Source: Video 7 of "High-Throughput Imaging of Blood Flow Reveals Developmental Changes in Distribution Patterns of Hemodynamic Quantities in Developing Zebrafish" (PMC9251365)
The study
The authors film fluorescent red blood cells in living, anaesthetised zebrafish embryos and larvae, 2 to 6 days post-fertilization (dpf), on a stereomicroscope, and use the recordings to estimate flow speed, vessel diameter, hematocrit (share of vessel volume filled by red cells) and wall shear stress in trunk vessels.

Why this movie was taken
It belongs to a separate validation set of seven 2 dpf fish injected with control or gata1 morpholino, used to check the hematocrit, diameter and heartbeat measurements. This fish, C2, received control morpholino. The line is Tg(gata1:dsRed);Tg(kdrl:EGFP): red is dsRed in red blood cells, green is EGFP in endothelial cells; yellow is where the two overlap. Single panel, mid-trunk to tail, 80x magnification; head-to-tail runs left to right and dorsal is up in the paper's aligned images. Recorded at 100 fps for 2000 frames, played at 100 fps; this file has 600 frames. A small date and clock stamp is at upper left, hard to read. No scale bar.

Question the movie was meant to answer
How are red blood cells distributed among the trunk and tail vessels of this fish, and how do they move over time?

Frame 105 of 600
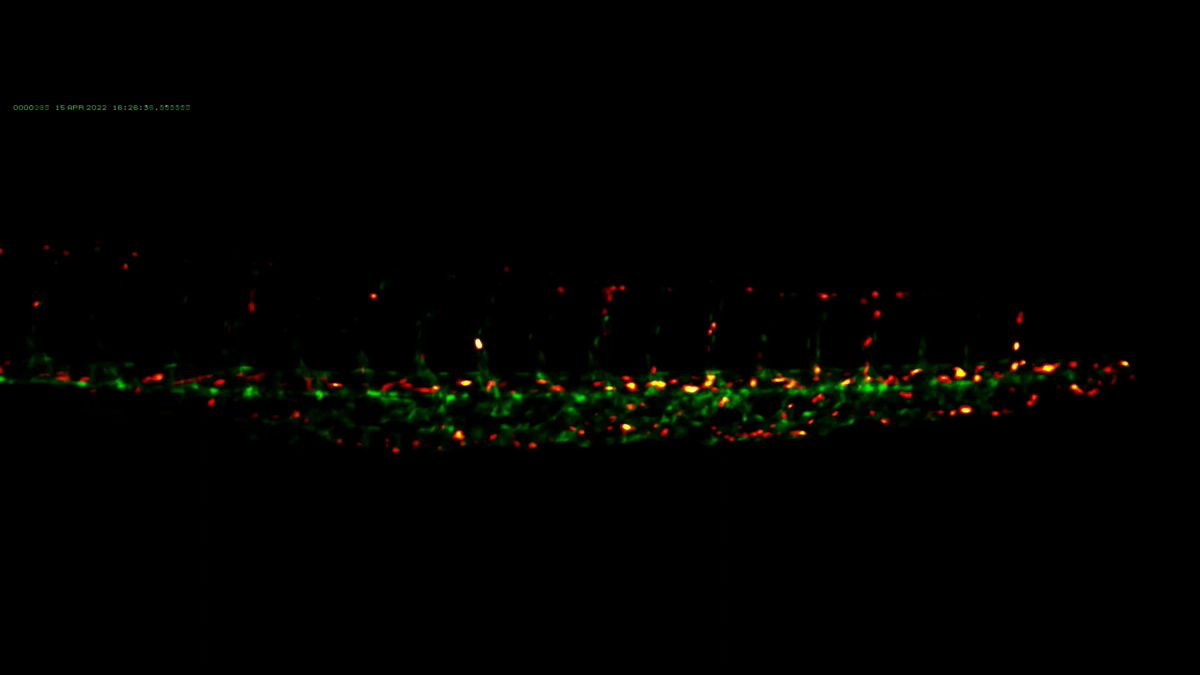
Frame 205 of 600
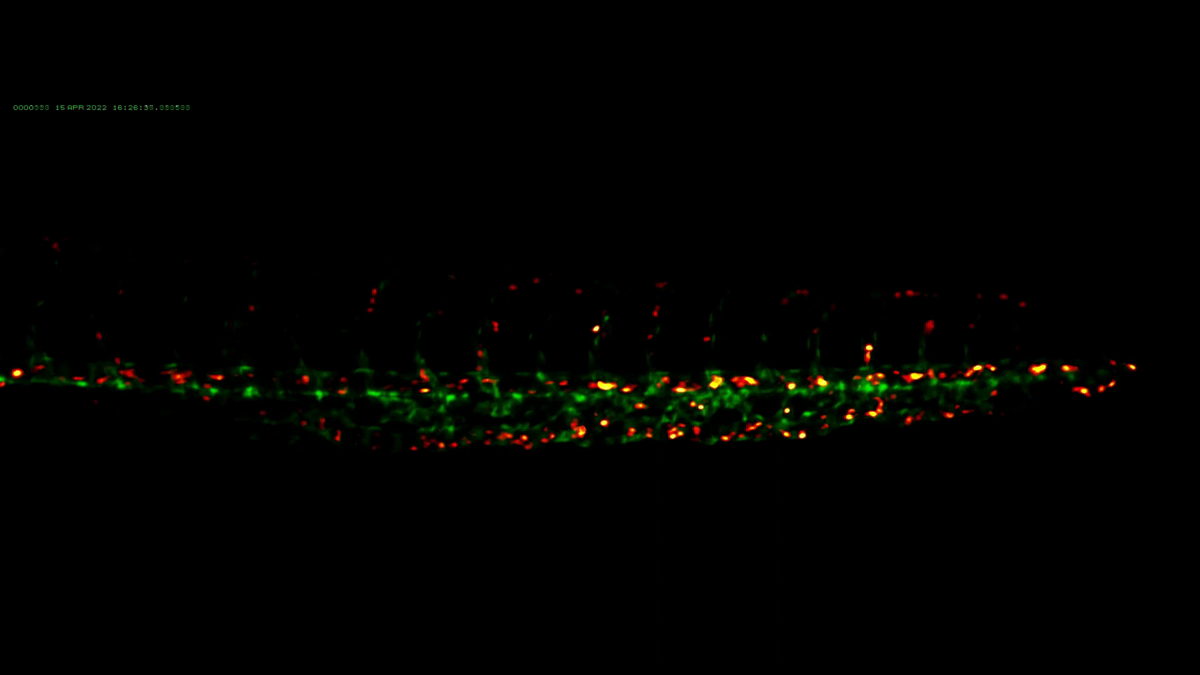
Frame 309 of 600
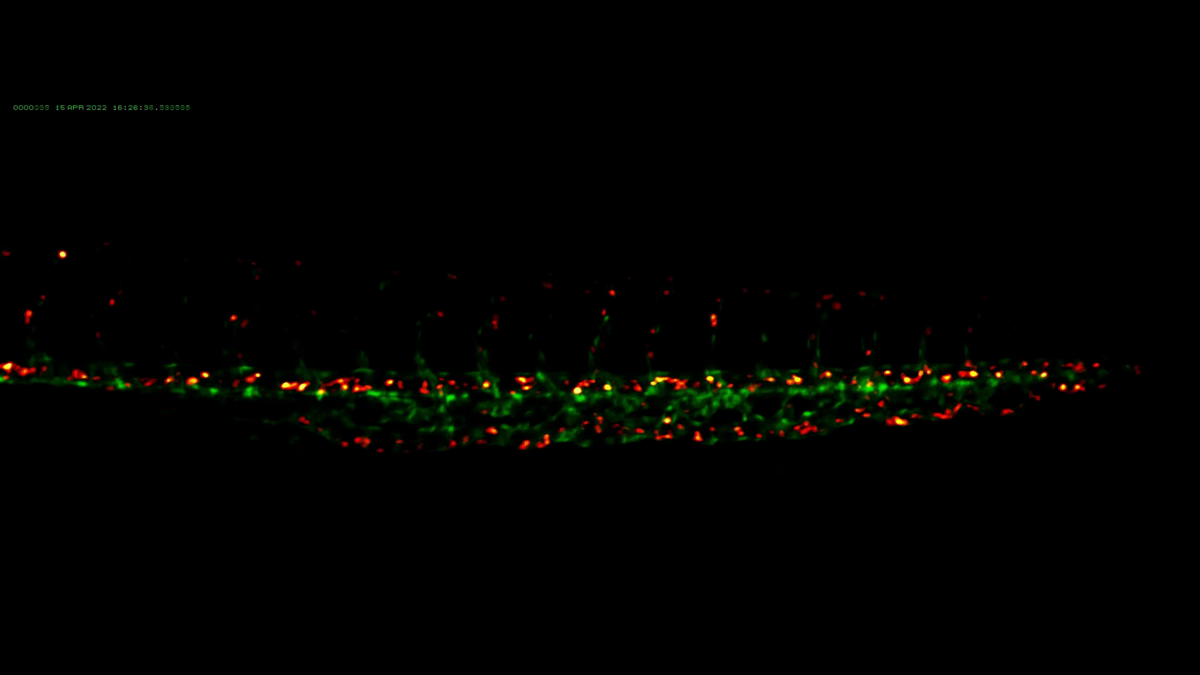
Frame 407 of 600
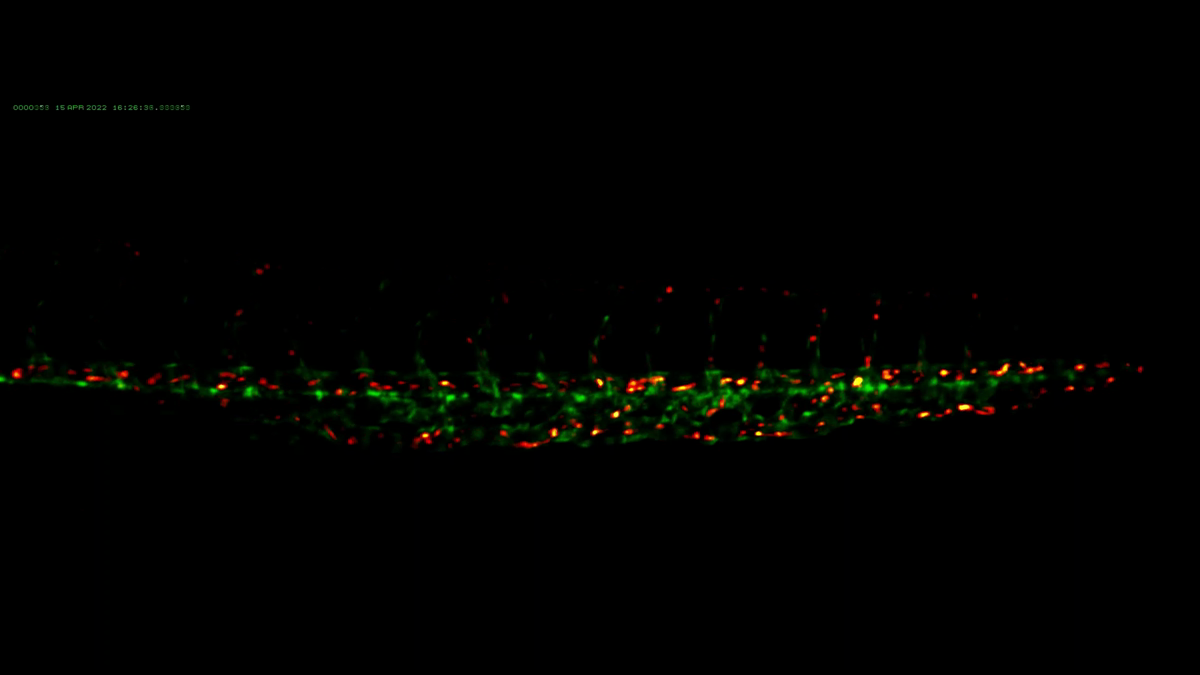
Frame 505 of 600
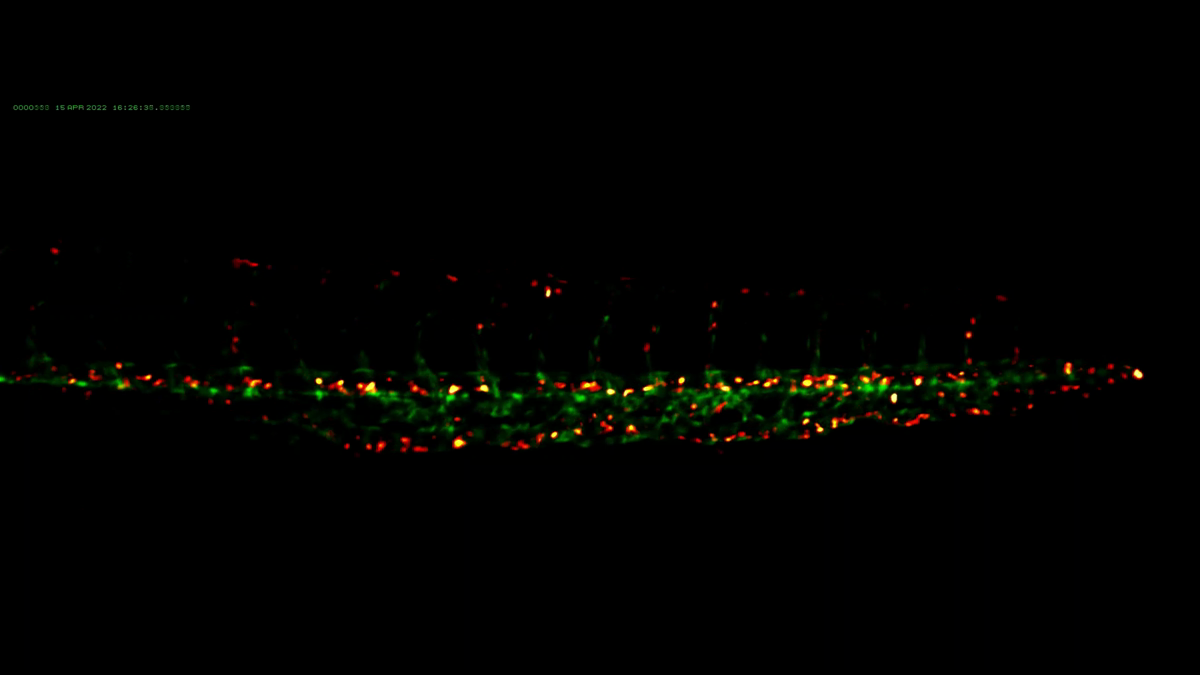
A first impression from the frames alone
One terminal artery switches from dense red-cell trains to almost none for about 20 beats, then refills. Seen: this branch carries closely spaced cells from about frame 90 to 205, almost none from about 237 to 437, and cells again afterwards. The aorta beneath stays populated, and the next artery headward keeps receiving climbing cells during the gap (kymograph tracks near frames 260-385). The loss is therefore specific to one branch rather than a fall in tail supply. Established: low-flow branches can receive disproportionately few red cells (plasma skimming). Inference: the branch may sit near a threshold where a small change in flow or mouth geometry flips it between cell-rich and plasma-only flow. Chance arrival or transient narrowing by endothelium or a cell at the mouth are alternatives.

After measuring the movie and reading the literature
Tail-tip artery nearly lacks red cells for seconds
In one 2-day-old zebrafish, the last small artery near the tail tip received almost no bright red blood cells for about 20 heartbeats while its neighbour kept filling; the few dim cells that did pass early in the gap moved at the usual speed, and chance arrival of scarce, clumped cells is the likeliest but unproven cause.

The last intersegmental artery before the tail tip loses almost all its bright red cells for a time. I counted 18 entries before frame 237, 1 dim cell during 237-436 and 9 after, while the next artery headward took 23 of its 63 crossings in that gap and the aorta stayed populated. The pulse (10.08 frames) and the 180 bpm shown for this fish (Fig. S9) make the gap about 7 s, or 20 beats. Two very faint tracks also occur in it, and refilling is partial.

The cause is untested: there is no plasma marker and no measure of mouth width, and this is 1 event in 1 vessel.

Flow did not stop early in the gap. Two cells crossed in 16-17 frames, against 16 for one timed before and 13-17 for three after. One of the two is lost in mid-path. An automated estimate failed in the gap. Frames 390-437 carry no marker, so perfusion there is inferred.

Is it a switch? The evidence is divided. Against chance: hand-counted gap p=0.009, by beats 0.002 (corrected 0.04), and unequal counts across the three periods, p=0.003, or 0.015 with the faint tracks. At one detection threshold, 4 of 17 vessels had improbable gaps (binomial p=0.009). For chance: corrected for the number of vessels, automated p values are 0.45, 0.50 and 0.11; block-count variance is ordinary (p=0.14-0.53); and the longest gap has p=0.70 if both faint tracks are real. The answer therefore depends on two barely visible cells and on a vessel chosen after the fact. I give chance with clumped supply about 65% and a shift in capture about 25%.

Supply explains only part. Clusters in the aorta coincide with the dense phase, and dorsal-edge load follows the branch over 50-frame blocks (rho 0.71), but not beat by beat (rho 0.14), and some dorsal clusters passed in the gap without entering. Cells slid past the mouth in the gap, and also at frames 5-24.

The dense-empty-refilled sequence recurred in 0 of 3 other movies. Two of the three have a persistently sparse tail-most artery; in control C1 its 4 entries fit random arrival, p=0.41.

The source paper treats plasma skimming as an average, and I found no time course of a branch in the text read or in Figs 6, S4 and S9. A 2017 zebrafish study already reports strongly varying flux and exponential entry intervals in these arteries. What remains is one branch-specific gap at 2 dpf. The full 2000 frames, with a plasma tracer, would decide.

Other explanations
1. Plasma skimming with a shift in what the mouth captures (about 25%). FOR: cells lay at the mouth in the gap and slid past (348-358, 380-392); the uncorrected tests above; dorsal clusters not captured. AGAINST: cells also slid past at frames 5-24, when the branch still received cells; cell speed did not fall for the 2 gap cells timed; corrected p mostly above 0.1. Skimming may also be why the branch is sparse at all, so it overlaps with the best explanation. Untested: capture fraction per cell.
2. Narrowing or a plug at the mouth (about 5%). AGAINST: 2 cells passed in the gap at normal speed and no fixed red object sits at the mouth. Untested after frame 390; EGFP is too faint to measure width.
3. Focus, drift or compression (about 3%). AGAINST: drift 0.1 px or less; x=970 stayed bright. Compression may have hidden dim cells, which would shorten the true gap.
4. Fall in tail supply (about 2%). AGAINST: aorta and vein stayed populated.

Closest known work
PMC5747476 (opened), the nearest: zebrafish trunk, 4 dpf; flux in single intersegmental arteries varied greatly in time, inter-entry times above 0.3 s were exponential, Poisson noise expected. Same: vessel type and sparse random entry. Left as new: one multi-second, one-branch gap at 2 dpf with near-normal cell speed in it; it found negative feedback at short intervals, which I did not test.
PMC10721208 (opened): 2 dpf Marcksl1 knockouts with low or no red-cell perfusion of intersegmental vessels, linked to diameter; network-wide, not transient.
PMC11480766 (opened): lingering cells at a microfluidic bifurcation; no effect on local partitioning.
PMC4552763 (not opened, abstract only): simulation in which all red cells can enter one branch.

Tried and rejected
Stopped flow: rejected for frames 287-330 on 2 cells. Automatic trackers failed on codec residue in the gap (a check and the lag estimate), so gap speeds rest on hand-read crossing frames. Tail-wide fall and drift: rejected. Dorsal-lane supply as the whole cause: not supported. Similar gaps elsewhere in this fish depend on threshold: x=232 gives p=0.21, 0.018, 0.013 and x=423 gives 0.37, 0.033, 0.050 at thresholds 8, 15, 30. Automated counts in Videos 8 and 9 missed visible cells and are not used as evidence.

